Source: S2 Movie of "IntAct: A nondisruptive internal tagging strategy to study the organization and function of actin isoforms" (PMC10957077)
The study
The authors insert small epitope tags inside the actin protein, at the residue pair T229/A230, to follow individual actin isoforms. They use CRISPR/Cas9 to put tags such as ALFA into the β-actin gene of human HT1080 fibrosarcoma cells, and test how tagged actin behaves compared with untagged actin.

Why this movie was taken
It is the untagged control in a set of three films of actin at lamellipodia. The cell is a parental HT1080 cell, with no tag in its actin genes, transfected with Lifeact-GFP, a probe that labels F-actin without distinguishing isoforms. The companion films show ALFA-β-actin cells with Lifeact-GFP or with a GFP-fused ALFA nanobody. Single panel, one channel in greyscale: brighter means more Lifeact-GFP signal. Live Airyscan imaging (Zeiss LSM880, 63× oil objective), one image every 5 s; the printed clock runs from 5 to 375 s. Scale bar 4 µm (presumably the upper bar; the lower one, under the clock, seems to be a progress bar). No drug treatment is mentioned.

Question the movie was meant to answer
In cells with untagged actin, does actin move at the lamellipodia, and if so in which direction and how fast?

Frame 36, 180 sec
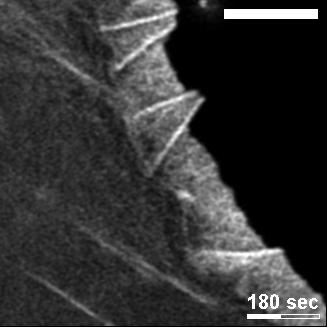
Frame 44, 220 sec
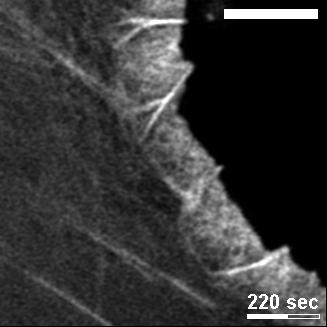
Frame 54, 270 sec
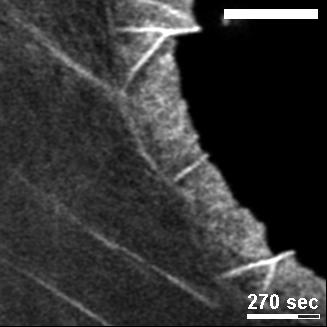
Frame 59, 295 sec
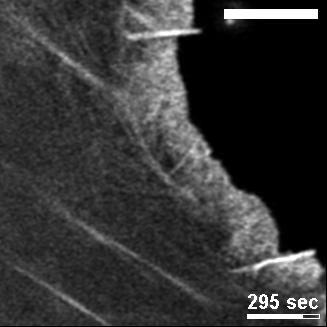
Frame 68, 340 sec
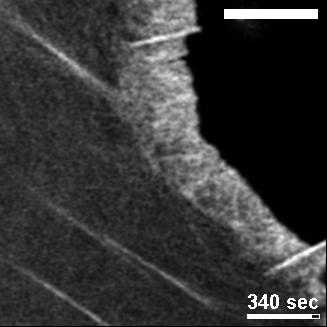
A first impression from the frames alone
F-actin spots recur at the same substrate-fixed cusps of the rear boundary while the meshwork flows past. Seen: a bright spot sits at a cusp of the rear boundary at about 170-180 s and disperses by 195 s. F-actin brightens again at about 215-235 s within a few tenths of a micrometre of the same place, and a node is still there near 255 s. A second cusp further along brightens at 310-320 s, is still marked near 340 s, and brightens again near 360 s, also almost in the same place. The notes call these transient stalls, but the sites seem to outlast each condensation. At 2-3 µm/min, material would move several micrometres over the first interval, so different F-actin must be condensing at one location. The deep lamella bundles stay still, so stage drift is unlikely. Inference: a substrate-fixed element, such as a nascent adhesion, repeatedly catches and compacts incoming network and pins the scalloped boundary. Positions were judged by eye from contact sheets.

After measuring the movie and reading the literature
Actin gathers at fixed boundary points
In one filmed cell, actin gathers at two points that stay nearly still where the streaming front sheet meets the cell body, and at one of them it clearly brightens, dims and brightens again; small adhesions probably hold these points, as described in 2008, but none was imaged here.

The front of this HT1080 cell is a streaming actin sheet with a scalloped rear edge. The first reader proposed that bright actin spots recur at fixed cusps of that edge. The fixed nodes are real at 2 of 2 named sites in this one cell; clear repetition is seen at 1 of 2.

The evidence against comes first. A test of whether discrete bursts repeat closer together than chance is borderline, p=0.05-0.17. Drift reaches 0.18 um end to end in one patch, near the 0.06-0.31 um between A's first two episodes. No adhesion marker was imaged, so the cause is untested.

At site A, midway down the boundary, actin is bright at 170-180 s, dims, is bright again at 220-230 s and strengthens after 335 s. At site B, nearer the lower spike, a patch moves inward, halts at 315 s and stays to the end; its later peaks could be flicker. Of 37 blob detections along the boundary, 29 fall at these two places. Along-boundary kymographs show both as vertical stripes, and streaks in the across-boundary kymographs run in and stop. A stationarity test peaks near zero velocity and exceeds all 2,000 shuffles, though its curve was drawn through the sites. B's stripe vanishes 0.6 um outward; A's control retains a weak trace. The network outside moves at 1.4-3.4 um/min. The boundary itself stands still, so zero motion at the nodes is not specific to them.

The nodes appear to hold the boundary. In frames 32-61 the edge wanders less at A (0.06 um) than on either side (0.29-0.52 um); in frames 62-75 this reverses, where the tracer leaves A. Averaged images show arcs meeting at A, and later at B.

The simplest inference, about 75%, is small adhesions arresting the network. Alexandrova and colleagues (PMC2535565) described the festooned boundary, apexes at stress-fibre tips, and nascent paxillin spots that slow the flow and draw the boundary forward. Actin-rich spots at early adhesions are known too (PMC3863413), and a model piles actin up in front of an adhesion (PMC8553091). Repeated catching by one anchor is what remains new. It rests on one site, and a rib reaches A during its second brightening, so uneven supply may explain it.

The source paper reports flow and its speed; Fig 4 and the reviewer exchanges read do not mention the nodes. The companion films give 0 of 2 clean repeats, neither being a fair test.

This is a clear example of a largely known arrangement.

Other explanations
1. Microspikes or ribs meeting at a node supply the brightness. A rib runs from the edge to A in frames 41-46, during its second brightening; none is visible in frames 34-36. Ribs elsewhere drift along the boundary. Probably contributes to peaks; about 10% as sole cause of the fixed nodes.
2. Local actin polymerisation at an early adhesion, as in actin-rich spots with Arp3 and FHOD1, instead of trapped network. Not excluded at A; B's patch arrives moving. About 25%, compatible with an adhesion anchor.
3. A fixed structure without adhesion: substrate irregularity, ventral fold, ventral actin or endocytic spot. One channel cannot exclude it; about 10-15%.
4. Drift, fixed pattern, scaling or splicing. Fixed pattern is argued against at B by the outward control and only partly at A; no duplicate frames. Drift of up to 0.18 um in one patch limits the claim of exact fixity but would not create nodes. Under 5%.
5. Chance repetition of texture. Rejected for persistence by the shuffle (0 of 2,000, post hoc curve); not rejected for discrete repeats.

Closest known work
Nearest: PMC2535565 (Alexandrova 2008, opened). Same: the lamellipodium/lamellum boundary is a festooned line with apexes at stress-fibre termini, likely adhesions; nascent paxillin spots locally slow the flow and the boundary advances to them. Differs: spreading cells, phase contrast with paxillin; no repeated F-actin brightening at one apex in the passages read. Left as new: that brightness change at one apex, with cause untested.
PMC3863413 (Myosin 1E, opened). Same: transient actin-rich spots at early adhesions, Lifeact. Differs: not linked to boundary cusps or to recurrence in the passages read.
PMC8553091 (model, opened). Same: actin aggregates into arcs with a density peak in front of an adhesion. Differs: simulation.
PMC12642665 (2025 preprint, opened). Adhesion slows flow; adhesion life cycle, not actin spots.
PMC3206032 (opened). Ventral F-actin waves; independent of the edge, a poor match.

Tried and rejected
Discrete-burst test: borderline (p 0.05-0.17); not evidence for repetition. Period in A's brightness: autocorrelation -0.40 at 25 s and 0.29 at 45 s, from too short a record. Boundary tracer: unreliable above s=4 um, beyond B before frame 55 and at A in frames 62-75. Outward control: clean only for B, frames 58-75. Same test on S3 and S4: uninformative. Not run: flow arrest at other boundary points, a reference curve drawn without knowledge of the sites, and drift-corrected spot positions (call limit nearly reached); adhesion imaging (no such channel).

